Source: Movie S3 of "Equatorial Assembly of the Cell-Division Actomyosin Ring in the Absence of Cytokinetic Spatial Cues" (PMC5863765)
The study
The authors ask what determines where the actomyosin ring forms in dividing fission yeast when cell shape, cell wall and known positioning proteins are removed, and whether properties of the actin filaments themselves matter.

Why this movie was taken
The authors wanted to use the compound swinholide-A on yeast spheroplasts, so they first tested it on purified actin. There are no cells here. Recombinant human β-actin, 10% labelled with Alexa Fluor 488, was polymerized beforehand, treated with biotin-phalloidin and put in an avidin-coated flow chamber. Left panel: DMSO (solvent control). Right panel: 1 µM swinholide-A. TIRF microscopy at room temperature; the display appears contrast-inverted, so labelled actin is dark on a pale background. The printed clock runs from 0 to 280 s over 8 frames (about 40 s apart if evenly spaced). Exactly when the compound was added relative to 0 s is not stated. The scale bar has no printed length; the related figure's legend gives 5 µm.

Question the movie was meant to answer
What, if anything, happens to pre-assembled actin filaments over time in swinholide-A compared with DMSO?

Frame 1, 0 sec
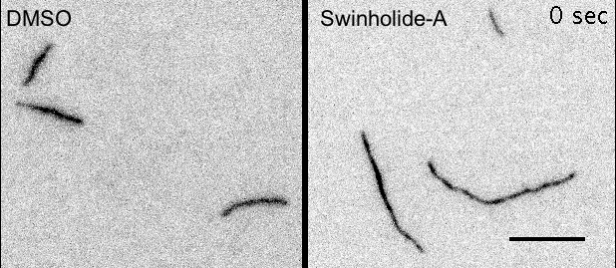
The system is purified β-actin, already assembled into filaments and probably held to the avidin-coated glass through biotin-phalloidin. Each filament is a two-stranded helix of subunits that normally exchange at its ends. Phalloidin is known to bridge neighbouring subunits and strongly slow their loss, so these filaments should persist unless something attacks them. With no cofilin, myosin or other cell proteins added, the experiment asks whether swinholide-A acts on actin directly. In earlier biochemical work, this two-fold symmetric macrolide bound two actin subunits, severed filaments and sequestered actin dimers. Severing should open gaps along a filament, whereas loss from the ends should shorten it without gaps.

At 0 s both chambers hold intact polymer. The DMSO panel has three filaments about 3–5 µm long, if the bar is 5 µm. The swinholide-A panel has two of roughly 9–11 µm and a short, faint one, so each filament is best compared with itself later. The long ones are essentially continuous, so any action of the drug has not yet visibly broken them. Weaker stretches, as on the bent filament, probably reflect sparse labelling or actin lifting out of the TIRF layer, and the thicker segment of its neighbour may be bundled filaments.

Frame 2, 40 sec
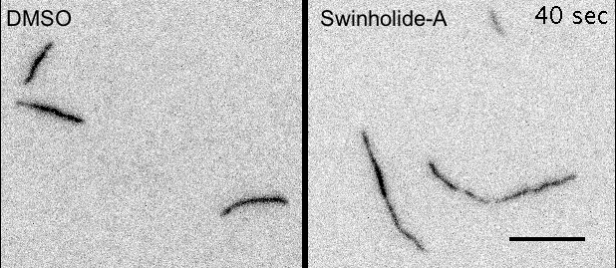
The actin in swinholide-A is now losing material from within the filaments, as expected if the drug severs them. The bent filament has opened two narrow gaps, one partway along an arm where it was already weak and one at the bend, which was strongly labelled at 0 s. Its two ends have barely moved, so loss from the ends alone cannot explain this. A single cut would be too small to resolve, so a visible gap probably means that subunits or short pieces have left, or that the cut ends have drawn apart. The remaining pieces stay in line, probably held by their biotin–avidin tethers.

The neighbouring long filament is still continuous but weaker along much of its length, and its thick segment has shortened; the short filament has also faded. The DMSO filaments keep their length and nearly all their signal, which argues against bleaching as the main cause, although local lifting out of the TIRF layer could contribute. Phalloidin has evidently not fully protected the polymer.

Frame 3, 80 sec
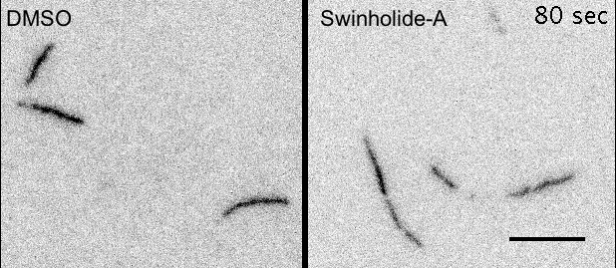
The severed actin is now leaving the glass, and loss spreads outward from the earlier cuts. In the bent filament the segment between the two gaps has gone except for a faint speck, leaving a space of roughly 3–4 µm if the bar is 5 µm. A short piece probably has few biotin–avidin tethers, so it can detach or be cut further. The longer arm also lost about 1 µm from its cut side while its outer end stayed put. That is some 370 subunits in 40 s, very fast for subunit-by-subunit loss from phalloidin-bound actin, so repeated severing probably contributes. The shorter arm has drawn in by about 0.3 µm at its outer end, so loss is not confined to the first cuts.

The neighbouring filament is now giving way at two places, just beyond its thick segment and at its slight bend, where the signal dips to about half that on either side; these are probably fresh breaks too narrow to resolve fully. The thick segment persists, perhaps because bundled filaments must each be cut. Both ends have retreated by about 0.4 µm, and the short filament has lost nearly half its signal. The DMSO filaments keep their lengths and at least 95% of their signal, so bleaching cannot explain these losses.

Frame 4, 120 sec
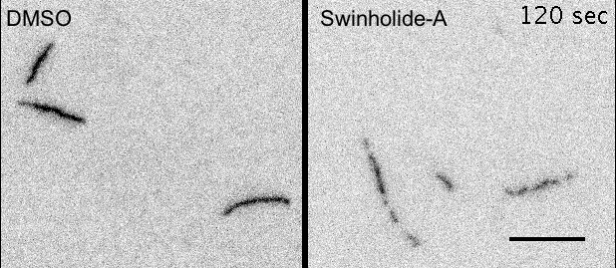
Severing is now widespread: the long filament that was giving way at two places at 80 s is in about five pieces. The break at its slight bend has widened to about 1 µm, further gaps have opened in its thin part, and another has isolated its tip beyond the thick segment. Because the outermost actin is still within about 0.6 µm of where it began while the interior is lost, the drug must be cutting at many sites. The widest gap lies at a bend, as one of the first gaps in the other filament did, so curvature may favour cutting; breaks on straight stretches appeared as early, so this is too few to say. The thick segment weakens but remains the strongest piece, consistent with bundling.

The other filament's shorter arm has lost about a third of its length, mostly from its outer end, and now curves, probably because fewer tethers hold it. Its longer arm keeps its span but has become patchy, with a gap isolating roughly the last 0.7 µm, and its slightly displaced inner end is more likely loose than growing. The central speck has gone and the short filament nearly so. The DMSO filaments are essentially unchanged.

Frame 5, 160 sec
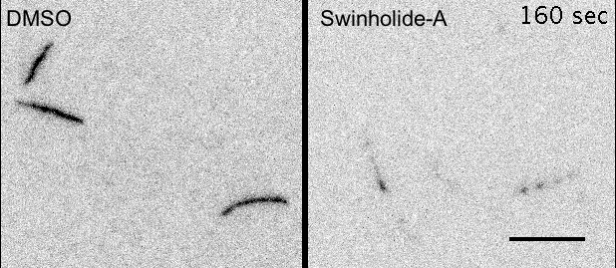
Disassembly has sped up: most of the actin left in swinholide-A at 120 s has now gone from the glass. Probably, as cuts accumulate, many pieces become short enough to lose their last biotin-phalloidin tethers or break into units too small to see. In the filament with the thick segment, the thin part has dwindled to a faint smear, and only about 1 µm at one end of the thick segment stays strong. Bundling there, or more tethers, could explain its survival.

The bent filament's short arm has nearly vanished. Its longer arm has lost about 1 µm from the inner end, and the rest is a few spots and a faint trail along the old path, probably short tethered remnants. Focus drift in this chamber could dim everything, but such uneven survival points to real loss. The DMSO filaments keep their length and signal, so phalloidin-bound actin is stable here without the drug.

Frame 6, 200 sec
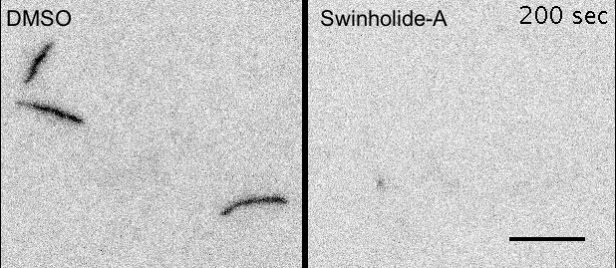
The swinholide-A chamber has now lost almost all of its filamentous actin. The tethered remnants of the bent filament's longer arm, still a row of spots at 160 s, have dropped to barely above background, and its short arm is only a faint trace holding about a tenth of its starting signal. In the neighbouring filament, the thin part has almost gone and the thick segment is down to one faint speck, close to the end that was strongest at 160 s. So that segment was slower to fall, not resistant, which fits a bundle or a densely tethered stretch that simply needed more cuts.

The lost actin is probably in solution as short fragments or drug-bound dimers, which diffuse too fast and carry too few labels to be seen; TIRF cannot tell these apart. No filaments regrow, though this assay was not set up to test whether the released subunits can reassemble. The DMSO filaments keep their full length and dim only slightly, so neither bleaching nor spontaneous disassembly explains the loss.

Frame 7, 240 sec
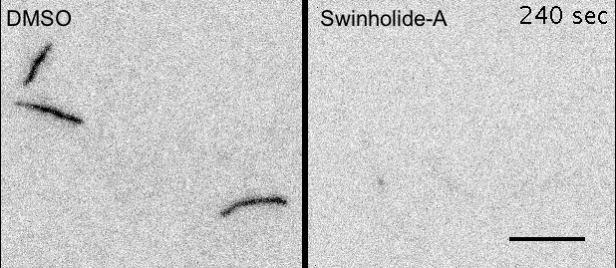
Disassembly in swinholide-A has essentially run to completion, so little more happens in this interval. The last clear remnant, the speck left from the thick segment, stays in place and is about a fifth fainter. It is probably a small cluster of labelled subunits still tethered through biotin-phalloidin, although a few labelled molecules stuck directly to the glass would look the same. Along parts of the old filament paths a very faint trace also persists, clearest where the bent filament's short arm lay, at about a tenth of its starting signal and no weaker than at 200 s. Sparse tethered or stuck actin could leave it, though so faint a trace could also be a residue of video compression. The slowdown probably reflects a lack of polymer left to cut, and says nothing about whether the drug is still active.

No new filaments appear, which is compatible with released actin being held in drug-bound dimers, but does not show it. The DMSO filaments keep their ends, shape and signal without further dimming, so the control polymer remains stable under the same imaging.

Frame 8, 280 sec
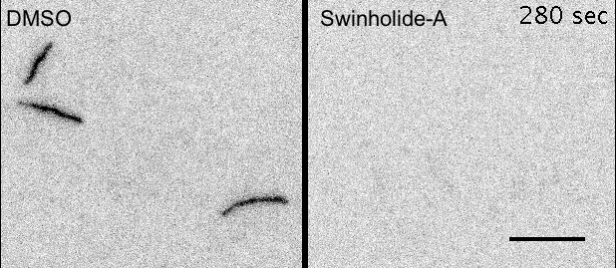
The last clear actin remnant in swinholide-A, the speck left from the thick segment, has now fallen almost to background, so no distinct filament or fragment remains. Its final tethered subunits may have been cut free, but a speck this weak probably carried few labels, so bleaching could also have removed it. The drug's effect therefore rests on the earlier gaps and fragments, not on this last loss. The faint trace along the bent filament's old short arm is unchanged, so a little actin may still be held on the glass.

The DMSO filaments remain continuous and strong, with about 95–98% of their starting signal and no measurable loss from their ends.

Over 280 s, then, swinholide-A took apart phalloidin-bound filaments from within, with no added severing protein, which supports direct action on actin. Whether the released actin is held as dimers remains unseen, and how cells' actin, with its turnover and binding proteins, would respond needs testing in the spheroplasts.

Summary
Actin filaments are helical polymers that normally exchange subunits at their ends. Here, biotin-phalloidin stabilises them and probably tethers them to the avidin-coated glass. In swinholide-A, two filaments of about 9–11 µm (if the bar is 5 µm) and a short one are present at 0 s. By 40 s the bent filament has gaps while its ends have barely moved. By 80 s the segment between those gaps has gone and its straighter neighbour is giving way at two places; by 120 s it is in about five pieces. Most of the remaining polymer leaves between 120 and 160 s, probably as short pieces lose their last tethers. A stretch of the thick segment lasts longest, as one faint speck from 200 to 240 s, and at 280 s only very faint traces along the old paths remain. The three DMSO filaments keep nearly their full length and about 95–98% of their signal at 280 s, so neither bleaching nor spontaneous disassembly explains the loss.

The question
Pre-assembled filaments in swinholide-A break internally, fragment and disappear almost completely within about 200–280 s, whereas DMSO filaments persist. The movie answers this clearly for the filaments shown. The frame at 40 s is the cleanest evidence for severing, because gaps open while the outer ends stay in place; at 80 and 120 s gaps keep opening in the interior while three of the four outer ends of the long filaments stay within about 0.6 µm of their starting places and the fourth retreats by about 1 µm. Frames at 160–280 s show near-complete loss, with DMSO as the control. The mechanism is only partly resolved: loss from original and newly cut ends contributes, and TIRF cannot show whether released actin is dimers, monomers or short fragments. There are only three filaments per condition, and the unknown time of addition prevents a true rate. Effects in cells are not tested.

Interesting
1. Both long filaments opened gaps at bends (40 and 80 s). Bending strain may favour drug binding or cutting, as cofilin is reported to sever bent actin more efficiently (PMC10111394), but each filament broke just as early at a second site away from its main bend. Confidence is low. Test: map first cuts against local curvature in many filaments, including ones bent by flow.

2. Loss was fairly steady rather than a late collapse. The bent filament lost about 19–23% of its starting signal in each 40 s interval up to 160 s, so more than half had gone by 120 s; the fraction of remaining actin lost therefore rose, to about 60% between 120 and 160 s. More cut ends and pieces falling below a tethering threshold could explain that rise. Remnants stayed as sharp at 160 s as before, which argues against defocus. Confidence is moderate for the pattern, low for the cause. Test: vary biotin density and drug dose, with a known addition time.

3. The thick segment outlasted thinner actin, although phalloidin did not prevent its loss. Bundling may delay severing, which could matter for bundled actin in a ring, but more tethers or labels could look the same, and its signal is partly saturated at first, so its early loss is underestimated. Confidence is low. Test: compare single filaments with fascin- or α-actinin-bundled ones, counting filaments by calibrated intensity.

